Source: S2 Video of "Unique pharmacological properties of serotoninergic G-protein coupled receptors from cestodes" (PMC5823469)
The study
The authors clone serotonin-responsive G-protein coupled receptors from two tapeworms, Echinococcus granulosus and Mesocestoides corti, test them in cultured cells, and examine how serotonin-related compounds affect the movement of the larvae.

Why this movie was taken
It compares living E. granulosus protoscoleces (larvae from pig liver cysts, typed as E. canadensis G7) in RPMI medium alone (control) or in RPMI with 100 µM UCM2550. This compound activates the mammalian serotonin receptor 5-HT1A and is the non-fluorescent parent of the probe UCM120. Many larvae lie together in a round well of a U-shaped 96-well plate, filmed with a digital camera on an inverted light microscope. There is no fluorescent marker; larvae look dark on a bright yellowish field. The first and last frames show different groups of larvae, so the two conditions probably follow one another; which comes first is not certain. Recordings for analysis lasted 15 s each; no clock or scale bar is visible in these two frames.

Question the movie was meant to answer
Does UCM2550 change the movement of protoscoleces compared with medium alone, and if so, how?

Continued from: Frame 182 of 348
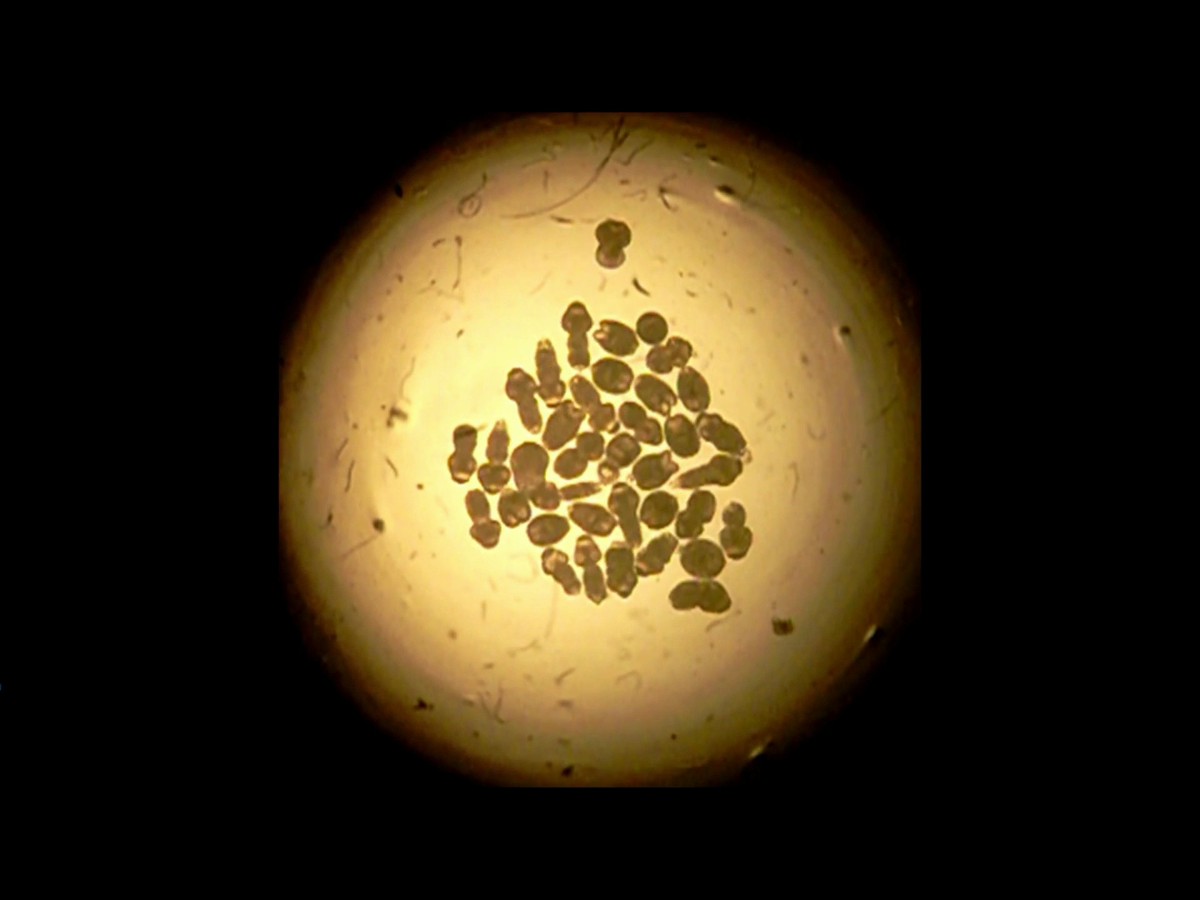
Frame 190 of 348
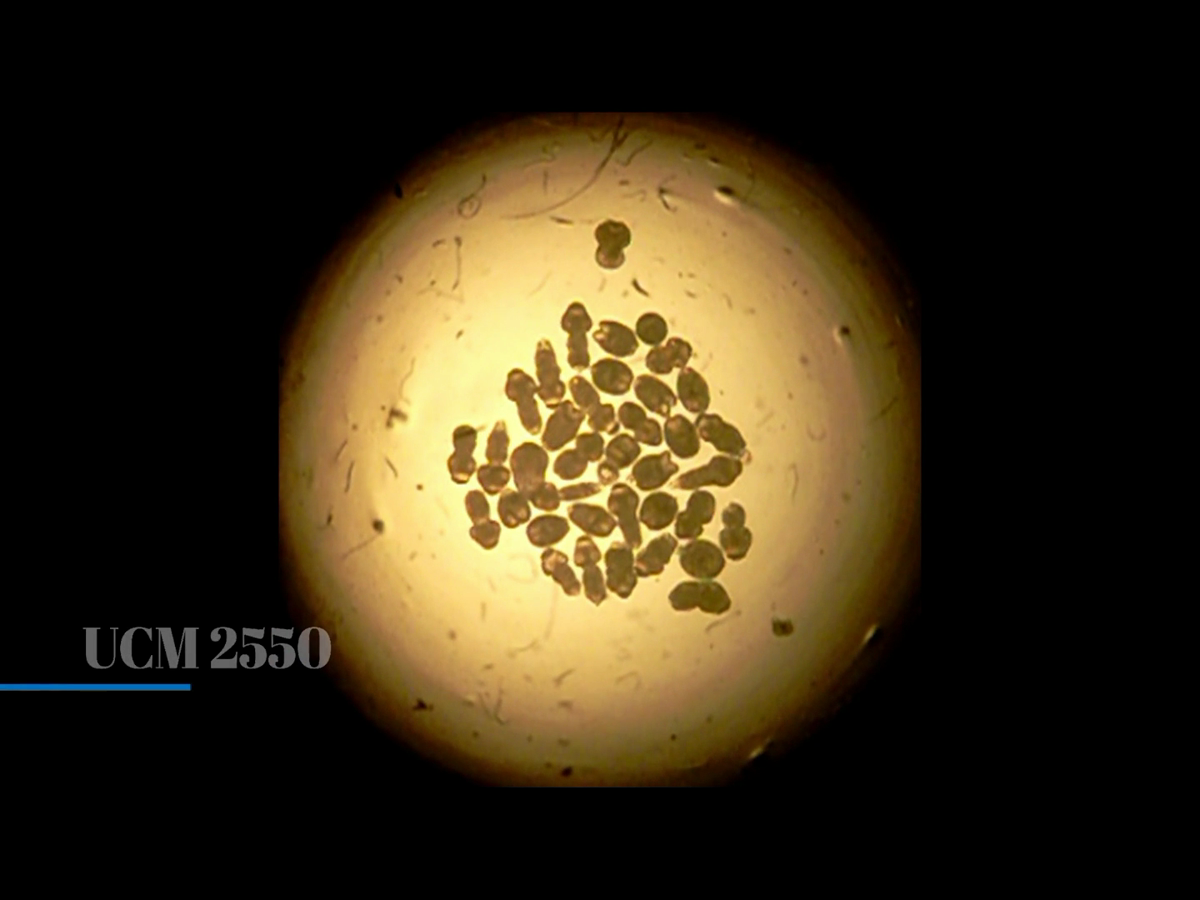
The label now confirms that these are the larvae in UCM2550, and over this short stretch they hold their postures. The isolated two-lobed larva, the tapered one at the group's side and the slender everted ones at its edge show no bending, stretching or drawing in. The field shifts very slightly as the clip opens, but debris on the well shifts with the larvae, so this is not muscle activity.

Many larvae remain everted and extended, so their longitudinal muscle is not locked in a strong whole-body contraction. Relaxed muscle, reduced nervous drive or an ordinary quiet spell could all explain the stillness of one larva. For the group it is already unusual: in every stretch of this length in the control, some larvae visibly changed outline. If this quiet persists, it would suggest that the compound suppresses motility, perhaps by interfering with serotonin signalling, but stillness alone would not identify the receptor.

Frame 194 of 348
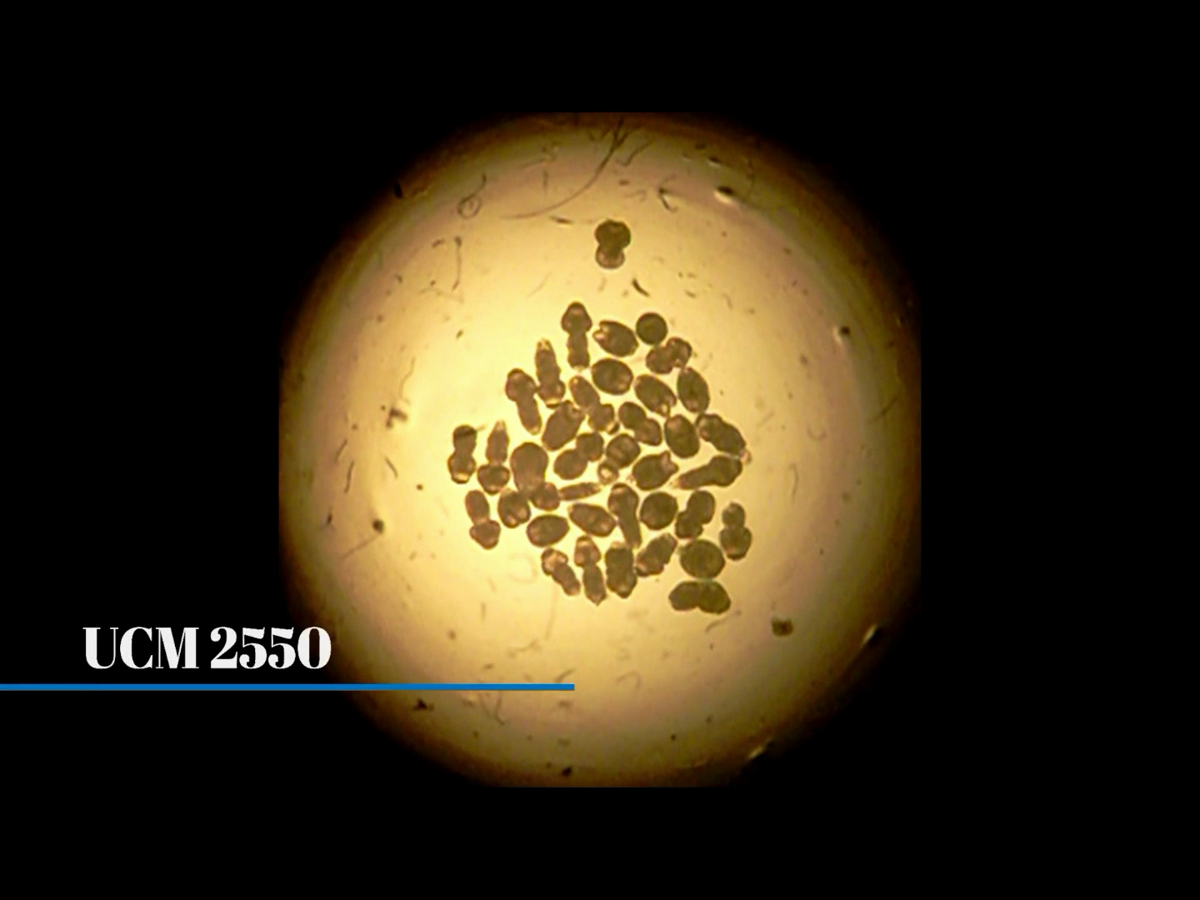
The larvae in UCM2550 still show no contraction, bending or eversion over these four frames. The isolated two-lobed larva keeps its waist, the tapered one at the group's side keeps its narrow end, and the slender everted larvae at the edge stay extended.

The quiet spell is therefore a little longer and shared by everted and compact larvae alike. It would fit muscle receiving less excitatory drive. In the control single larvae also paused for this long, but not the whole group at once, so a shared effect is more likely than separate pauses, though the interval is still short. Holding an extended posture needs little active muscle work, so these shapes do not show whether the larvae are relaxed, paralysed or simply resting.

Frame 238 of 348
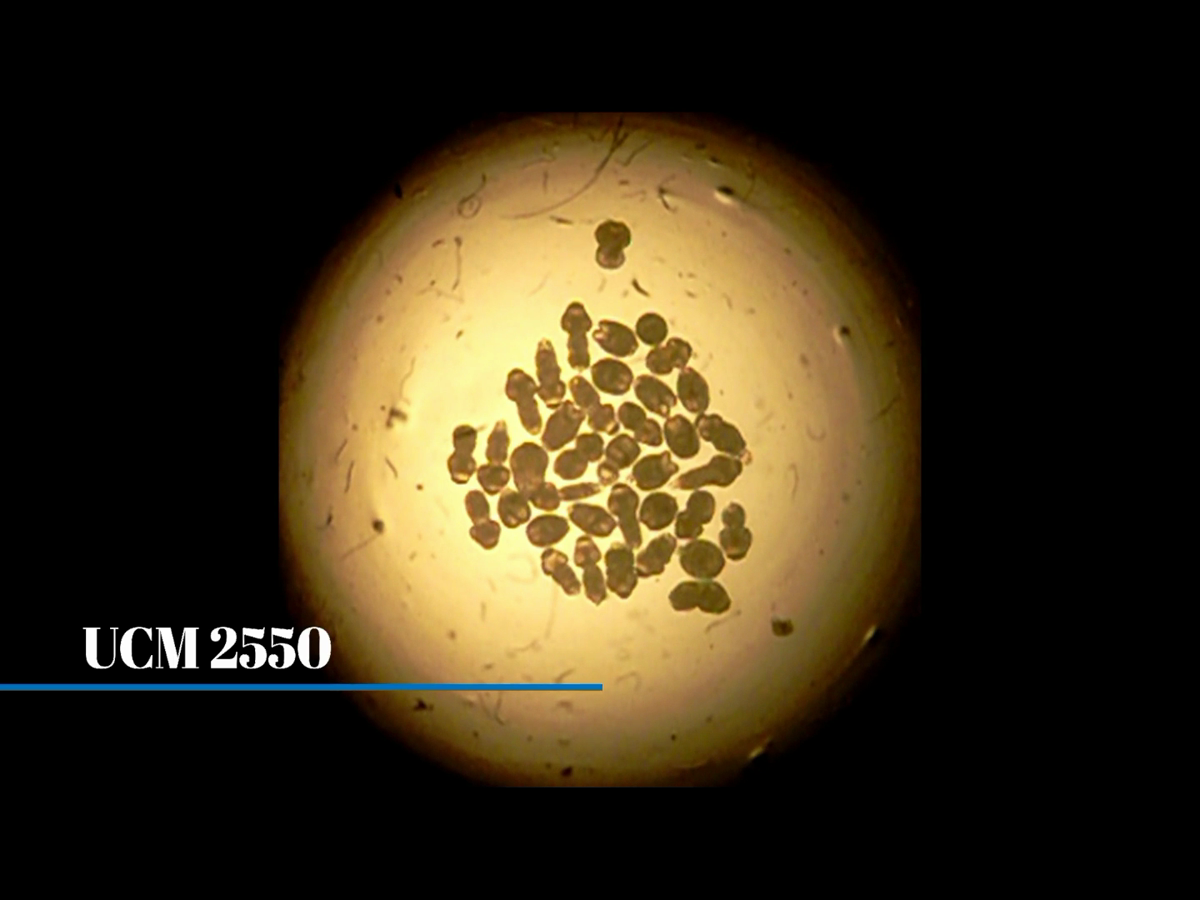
The larvae in UCM2550 stay almost motionless for 44 frames, and now the stillness carries more weight: over similar stretches, several everted control larvae lengthened, bent or drew in, and the control group's outlines changed roughly twenty times as much. Here the isolated two-lobed larva, the tapered one at the group's side and the slender everted ones at its edge all keep their waists, tips and angles. Any shift is at most about 2% of a body length. Pauses in separate, unsynchronised individuals should not normally coincide across a whole group, so a shared loss of motility is now more likely than a resting spell, assuming both clips play at the same speed.

The mixed postures argue against a uniform spastic contraction. Muscle has probably lost excitatory drive, perhaps because the compound blocks a tapeworm serotonin receptor despite activating the mammalian one. An inhibitory receptor, an off-target action or general toxicity would look the same, and intact outlines do not show whether the larvae are alive.

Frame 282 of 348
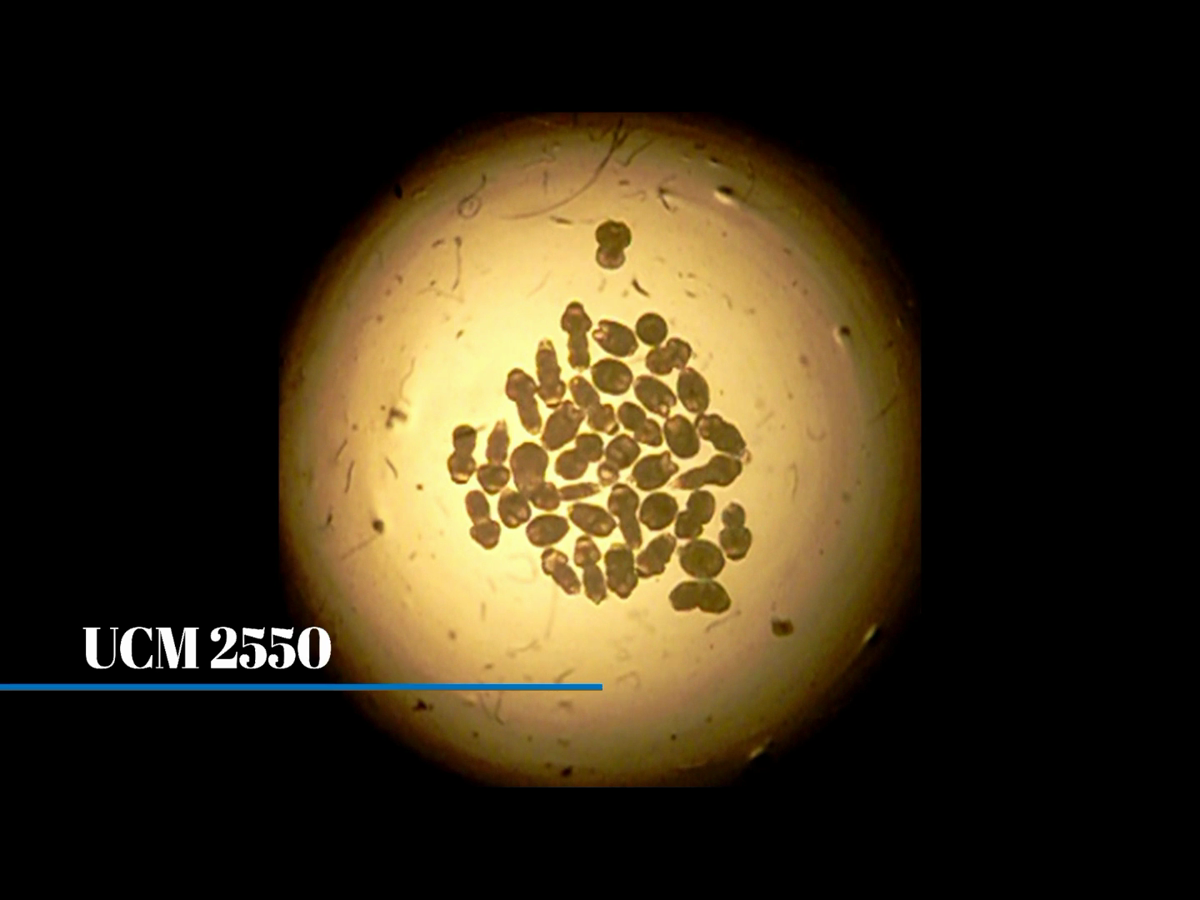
The larvae in UCM2550 remain almost motionless, so their lack of normal movement now spans about 100 frames since this group appeared. The isolated larva keeps its waist, the tapered one at the group's side keeps its narrow end, and the everted larvae at the edge hold their angles. The stillness is not quite complete: a two-lobed body in the middle of the group has very slowly shortened by about 2% as its lobes draw together. Weak residual muscle tone or passive settling could do this. Over a comparable stretch, the control's isolated larva had lengthened by about 14% and drawn back, and the large elongated one had bent its front.

This persistence strengthens the case for suppressed motility over a shared pause. The muscle layers are not visibly alternating, and the retained everted postures still fit a loss of rhythmic drive better than a strong whole-body contraction. Small movements of a tucked-in scolex could go unseen. At 100 µM the compound could also act beyond serotonin receptors, and only washout or added serotonin, neither shown here, could test whether the larvae recover or whether serotonin signalling is involved.

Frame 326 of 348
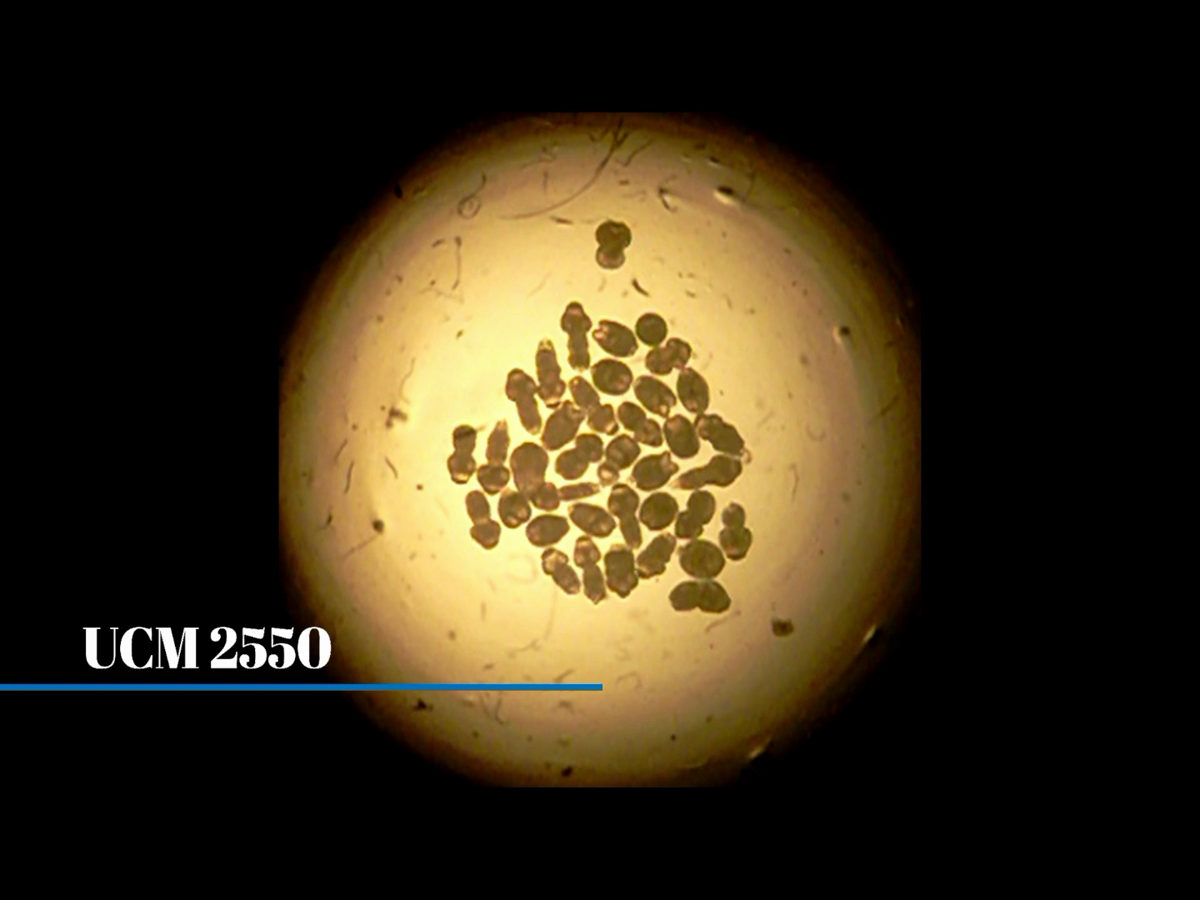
The larvae in UCM2550 still show no normal movement, and their quiet now spans about 144 frames, approaching the length of the control clip. The isolated larva, the tapered one at the group's side and the slender everted ones at the edge keep their outlines, with no contraction that then relaxes. Only a faint creep remains: the two-lobed body in the middle has shortened by nearly 3% since the clip began, and the head of one everted larva at the edge has leaned over by about a pixel. These changes are gradual and one-way, so they may be weak muscle tone or passive settling rather than the control's back-and-forth cycle.

By this point in the control, the large elongated larva had bent its front, partly straightened and bent it again, so slow cycling alone is unlikely to explain the difference. The compound has probably suppressed the alternating muscle activity in everted and compact larvae alike. Whether it acts at the nerves, at serotonin receptors on the muscle or through general toxicity remains open. The movie also does not show these larvae before exposure, so it cannot reveal how quickly movement was lost.

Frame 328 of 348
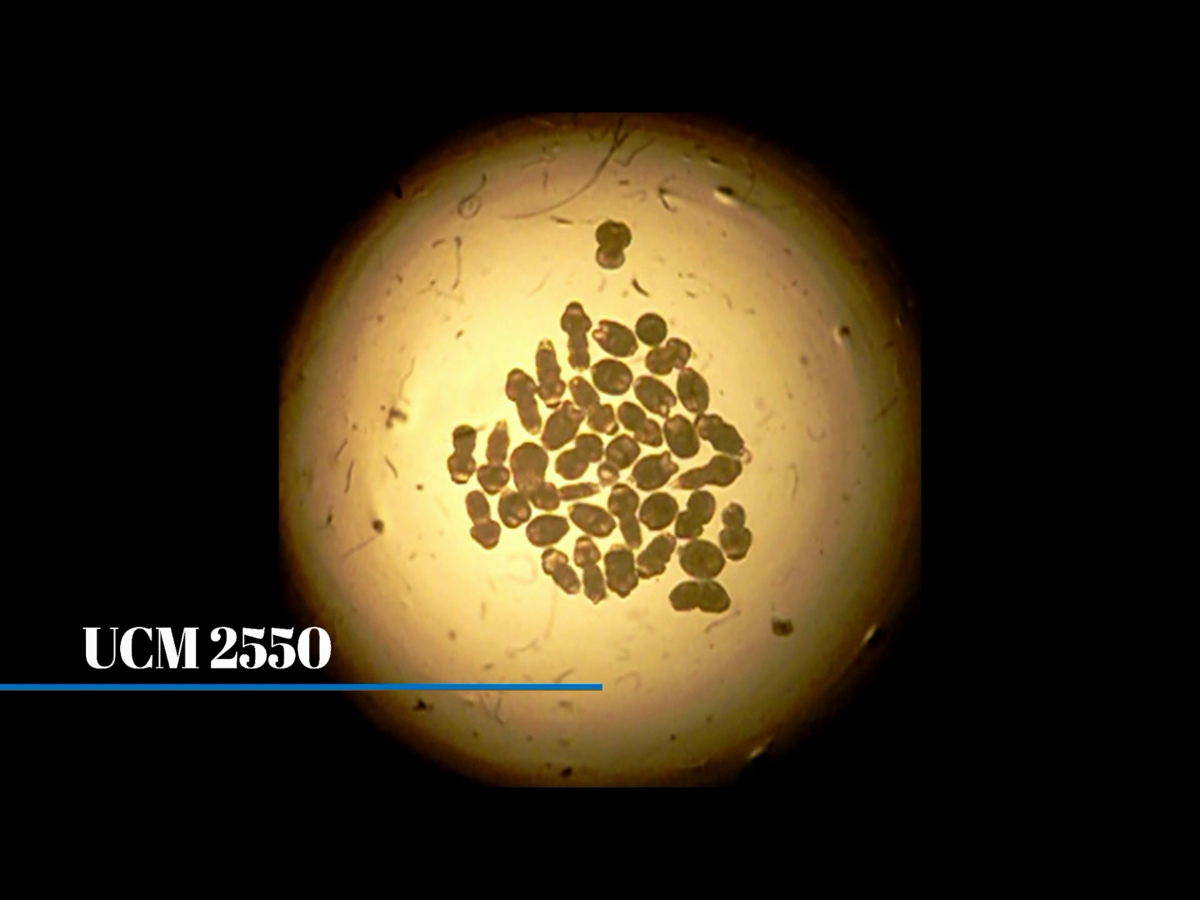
The larvae in UCM2550 still show no contraction, stretching or eversion, and the isolated larva, the tapered one at the group's side and the everted ones around the edge keep their outlines. Two frames add little to the long quiet spell.

Beside the tapered larva, a neighbour carries a small, clear bulge at one end that does not change over this step. It could be a remnant of the stalk that once joined the larva to the cyst lining, or a bleb of damaged tegument. Most bodies otherwise keep smooth edges, so gross surface damage is not an obvious cause of the stillness. A few, including this neighbour, have scalloped outlines, which surface folds or damage could both produce, and outlines at this resolution cannot rule out subtler toxicity.

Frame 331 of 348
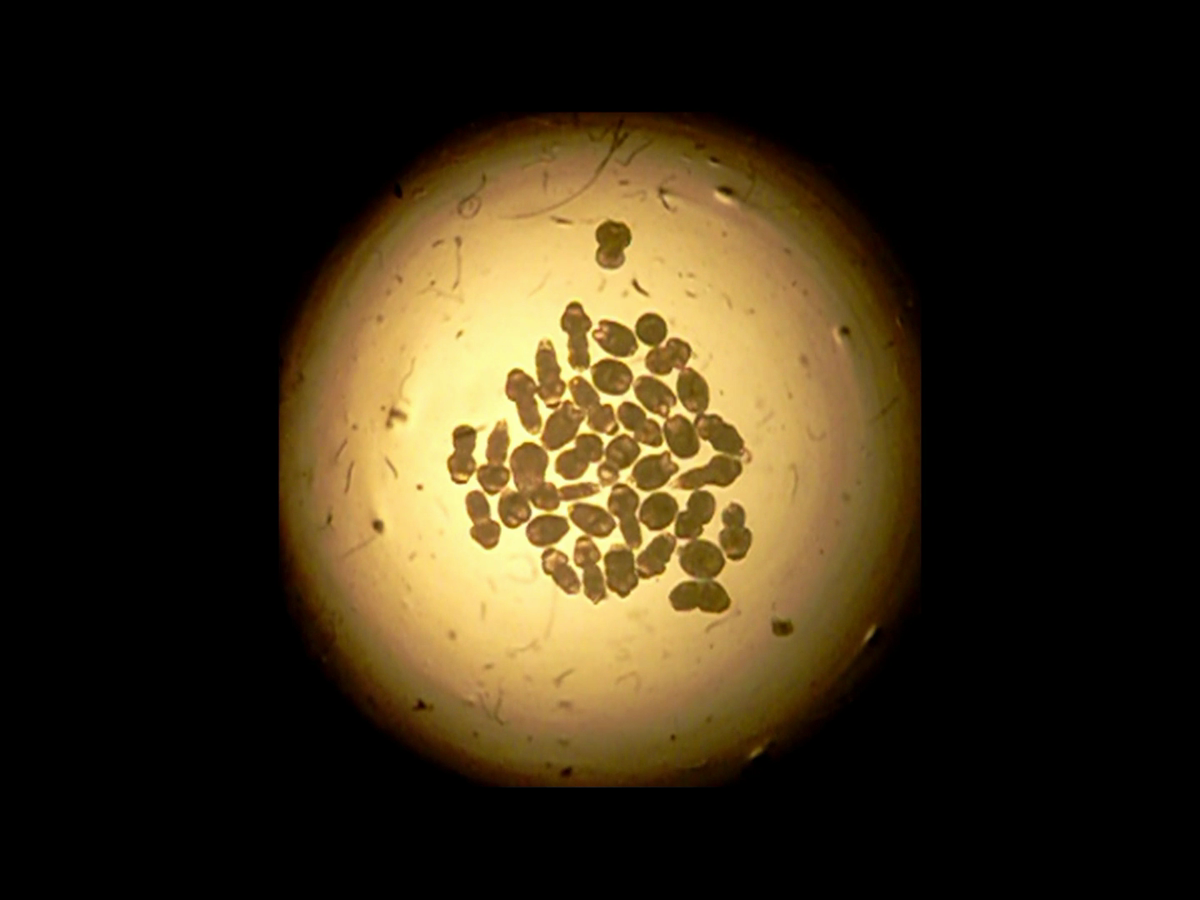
The larvae in UCM2550 remain still across these three frames: the isolated larva keeps its waist, the tapered one its narrow end, and the everted larvae around the edge their angles. The clear bulge on the tapered larva's neighbour also neither swells nor shrinks, so if it is a tegument bleb, it is not visibly growing over this brief step. The UCM2550 label has gone, but these are the same larvae in the same places, so this is not a washout or a new treatment.

So short a step adds little by itself, but it extends a quiet spell of nearly 150 frames in which muscle has changed no body by more than a few per cent. Suppressed motility remains the likeliest reading. The larvae could still be alive with their muscle merely undriven, or dying; without a recovery or viability test, the movie cannot tell these apart.

